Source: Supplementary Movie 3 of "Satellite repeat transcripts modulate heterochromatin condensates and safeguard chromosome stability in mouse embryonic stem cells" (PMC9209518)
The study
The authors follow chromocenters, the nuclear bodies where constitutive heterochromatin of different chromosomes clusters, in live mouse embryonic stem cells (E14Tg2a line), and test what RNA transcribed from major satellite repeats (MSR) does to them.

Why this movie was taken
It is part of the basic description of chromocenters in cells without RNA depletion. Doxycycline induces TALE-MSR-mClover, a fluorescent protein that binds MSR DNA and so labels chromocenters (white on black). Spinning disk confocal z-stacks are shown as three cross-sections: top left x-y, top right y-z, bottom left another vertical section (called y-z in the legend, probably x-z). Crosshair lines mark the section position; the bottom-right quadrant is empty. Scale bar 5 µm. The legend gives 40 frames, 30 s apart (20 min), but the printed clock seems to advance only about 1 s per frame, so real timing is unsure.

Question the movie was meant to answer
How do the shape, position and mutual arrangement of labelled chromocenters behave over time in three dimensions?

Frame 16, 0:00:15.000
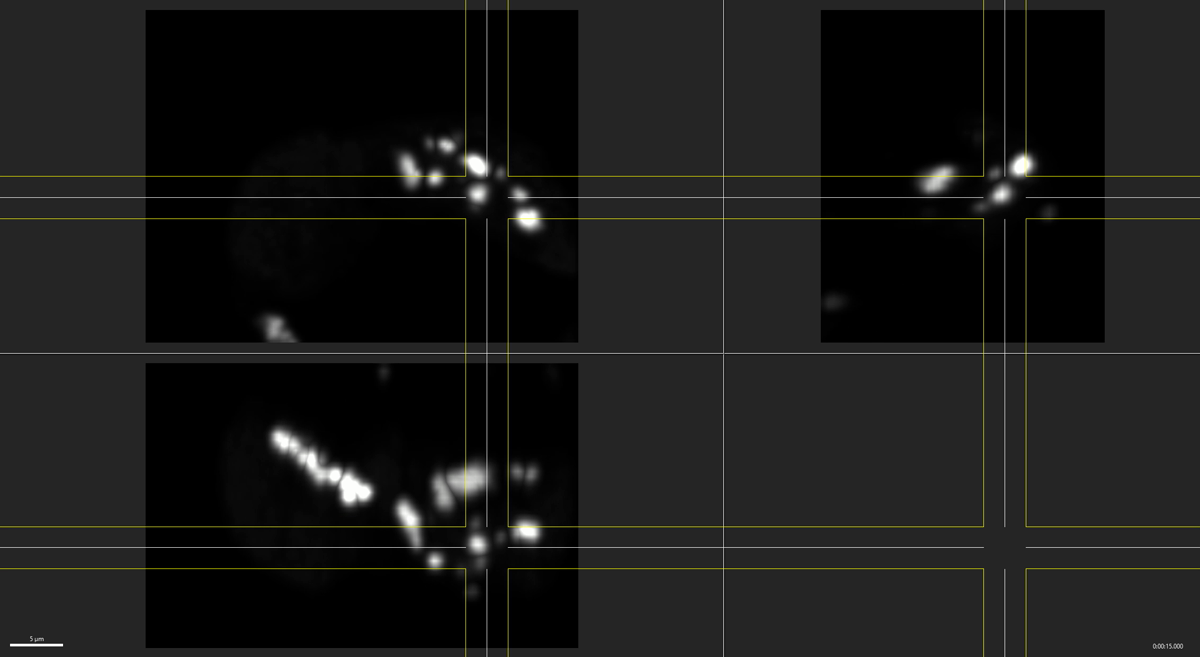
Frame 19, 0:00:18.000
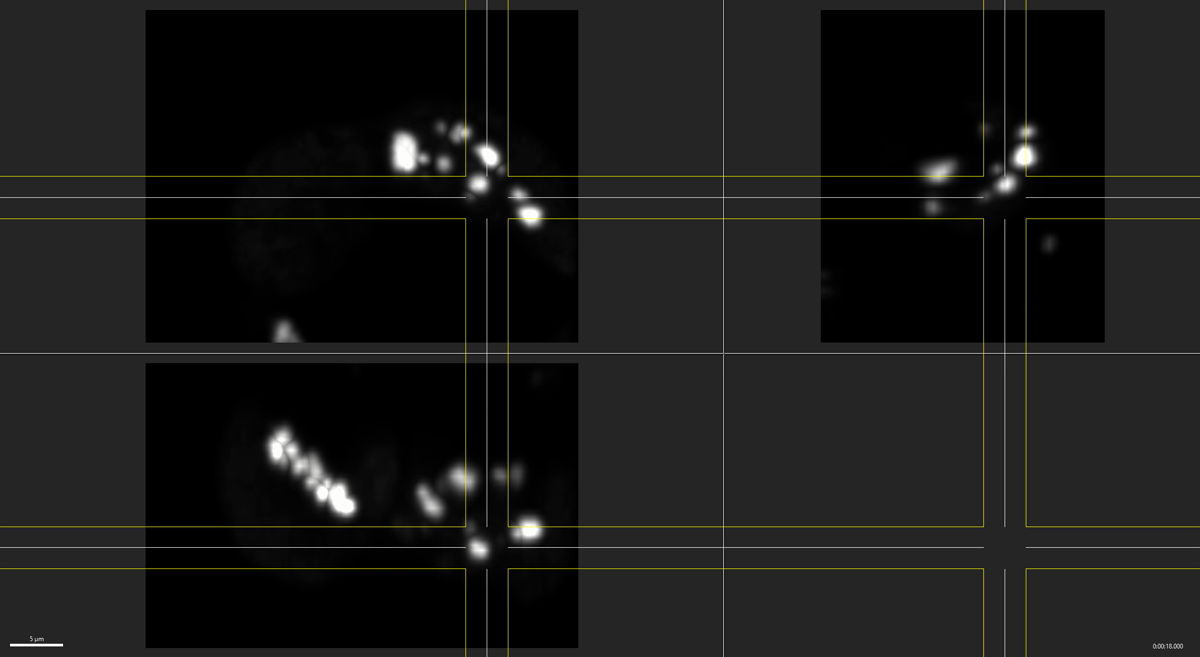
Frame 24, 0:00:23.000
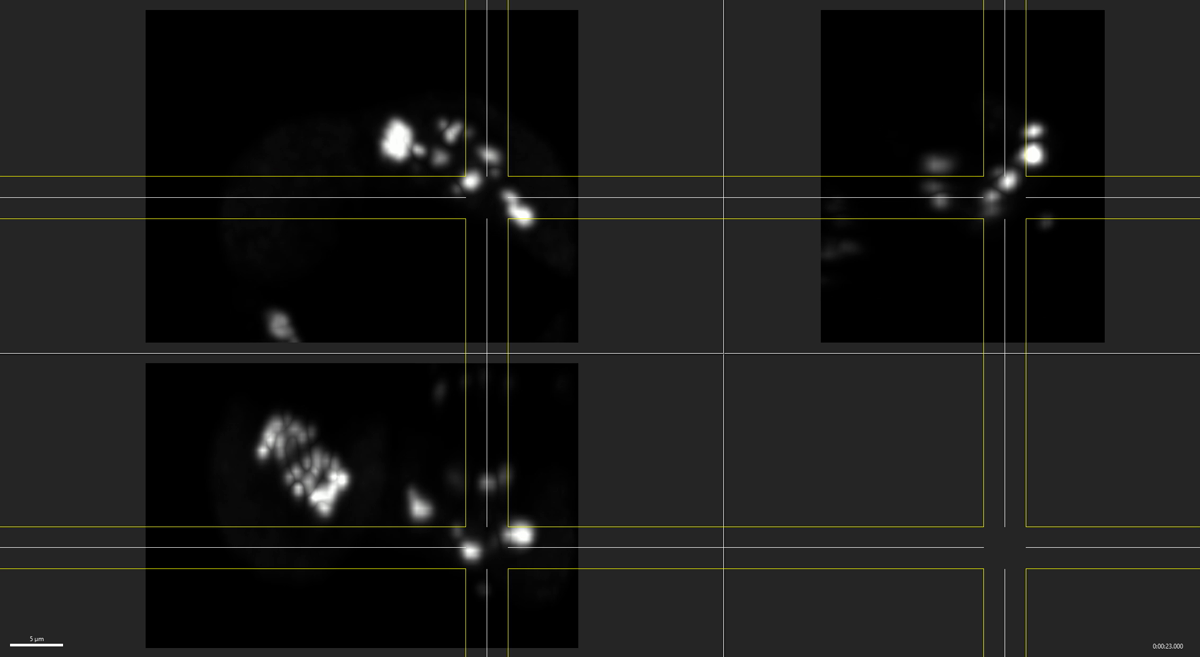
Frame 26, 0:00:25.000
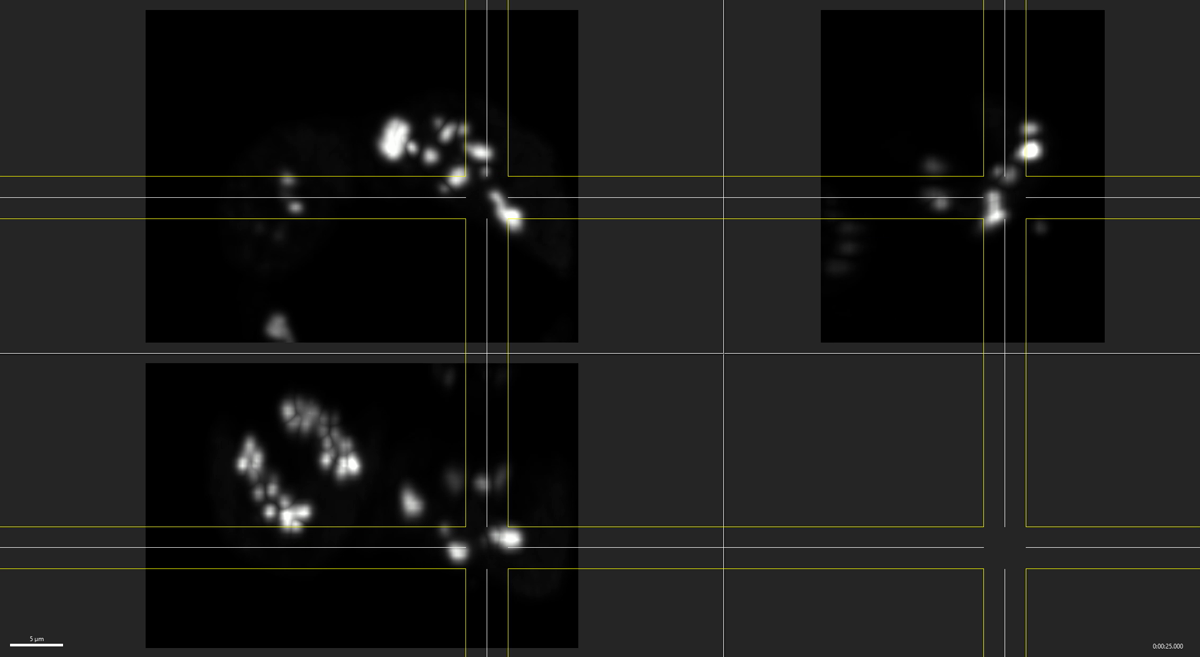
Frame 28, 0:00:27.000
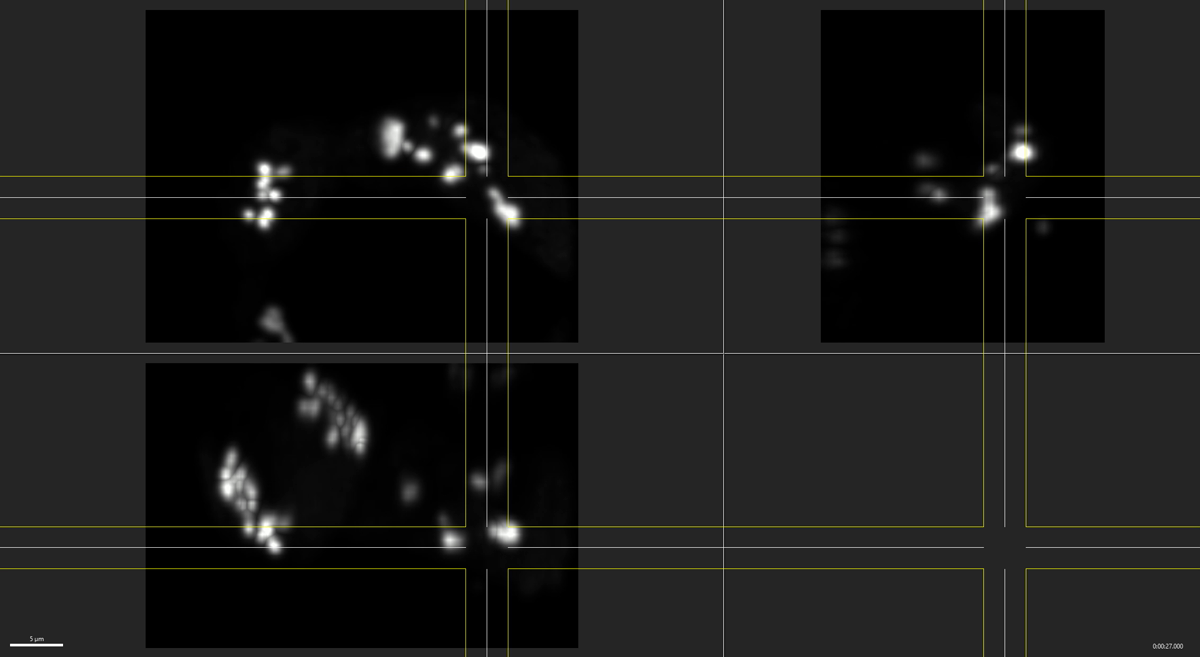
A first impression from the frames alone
Two interphase chromocenters bridge and become one body without RNA depletion. Seen: a small and a larger focus approach, the dark gap between them fills (about frames 19-24), they travel as a dumbbell (25-29), and the dip becomes a shoulder and then disappears (31-34). The bridge fills while the spacing hardly changes, so contact seems to come before shortening. Inference: this is coalescence through a connecting strand rather than simple collision. It matters because cells that keep satellite RNA are the baseline for any claim about merging. Blur, or rotation of the pair along the optical axis, could produce part of it.

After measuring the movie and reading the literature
Two heterochromatin bodies become joined, then draw together
In one pair of repeat-DNA clumps followed in one living mouse stem cell, a small and a large clump drift together, become joined by a neck that blur does not explain, and draw into one elongated body, although part of the apparent final fusion is probably the pair tilting away from the viewer.

Tests needed to prove coalescence (mixing, conserved intensity, raw 3D shape) cannot be run on this saturated, projected movie, and the detailed sequence rests on one pair in one nucleus. Within that limit, the two chromocenters do become joined, though not quite as first described.

The small focus approaches its larger neighbour steadily: 3.9 µm apart at frame 10, 2.7 at 14, about 2.0 at 23. The gap brightens over this period. The first reader took that as a bridge forming at nearly constant spacing, but spacing is falling and two unbridged spots predict the brightness to within about a dozen grey levels.

A connection beyond blur appears at frames 24-28. At 2.2-2.3 µm spacing the gap measured 77-82 grey levels before contact (frames 17-19) but 155-164 afterwards (26-28). The ridge is continuous. Clipping by the displayed slab is unlikely: frames 18 and 21, inside it, show no neck, and frame 25, near its face, does. Fitted separation rises from 1.96 to 2.31 µm, which might mean a stretched strand. Against that, letting the large focus elongate removes most of the excess (6-27 levels remain), and fit residuals are high. A lobe drawn out of the large focus is an equally good description.

Spacing then drops from 2.28 to 1.63 µm over frames 28-30. From 30 to 37 the x-y shoulder fades while the depth offset grows from 4 to 10 pixels and true separation stays at 1.6-1.75 µm; y-z still shows a shoulder. Tilt probably explains much of the apparent final merger, though that offset change is only about one z-step and some fits sit at a bound. The body ends elongated, aspect ratio 1.5-1.7, not rounded.

Elsewhere the count is 1 of 2 undepleted cells, by eye: a Movie 2a pair joins, parts and rejoins, while a Movie 2c strand ends in separation. In one RNA-depleted cell a touching pair also compacts. These counts speak against irreversibility and say nothing for a role of RNA.

The source paper already reports coalescence, separation and extrusions, citing this movie, and counts events with and without depletion. A reviewer doubted the original Movies 2 and 3; for this pair, orthogonal views support a connection. Fusion, splitting and elongated satellite fibres are known in oocytes, and nucleoli merge through a brief neck and round slowly. Liquid behaviour does not follow; such foci can be polymer globules. This is a clarified example of reported behaviour.

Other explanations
1. BLUR ONLY. For: explains gap filling at 14-23. Against: twice the gap brightness at matched 3D spacing in 26-28. About 0.07 for the whole event.
2. ROTATION ALONG THE OPTICAL AXIS. For: z offset grows from 4 to 10 px at 30-37. Against: z offset is only 0-3 px at 24-28, and 3D distance falls from 2.3 to 1.6 µm at 28-30. As sole cause 0.08; as contributor 0.7, since the z change is only about one z-step.
3. SLAB CLIPPING. For: the large focus is at or beyond the slab face (about -21 px) and dimmed at 22-23. Against: frames 18 and 21 are inside the slab with no neck (excess 8 and 5), frame 25 is near the face with one (41). About 0.07.
4. LOBE OF THE LARGE FOCUS OR A THIRD BODY BETWEEN THEM. For: the large focus elongates, free-width fits absorb most of the excess, y-z frames 26-28 look lobed. Against: no separate persistent maximum in the ridge. Not excluded; about 0.35. A lobe would still be a connection; the stretched-strand reading would fall.
5. DOCKING WITHOUT MIXING. For: aspect ratio 1.5-1.7 at the end; a Movie 2a pair parts and rejoins. Not excluded; about 0.35.

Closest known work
Nearest: PMC9209518 (source; opened): same event class, same cells, this movie cited for it. Left as new: only the stage-by-stage description of one pair (later neck timing, possible re-lengthening, tilt).
PMC10716162 (opened): live TALE imaging in mouse oocytes; chromocenters fuse and split, with highly elongated satellite fibres in irradiated oocytes. Same: live fusion and elongated satellite connections. Differs: cell type, irradiation.
PMC6879204 (opened): human nucleoli coalesce through a neck discernible for minutes and round over hours. Differs: nucleoli.
PMC7163299 (opened): fibroblast heterochromatin foci resemble collapsed polymer globules; a caution against inferring a liquid from merging.
PMC8613291 (not opened, abstract): chromatin network retards nucleolar coalescence.

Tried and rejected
Free-width fits explain much of the neck by elongating the large focus; reported as evidence against a distinct strand, not discarded. The fixed-shape model has high residuals at 24-28, so the matched-spacing comparison is preferred as the main test. Summed intensity rejected: threshold-80 sum falls from 115 to 90 over frames 29-40 under saturation, projection and tilt. Printed clock rejected as real time: a mitotic cell goes from plate to separated sets over about frames 23-31, plausible at 30 s and not at 1 s per frame (movie sheets; established knowledge). Not done: the same neck measurement on other touching pairs in this nucleus, necks in Movies 2a/2c quantified, event rates with and without depletion.

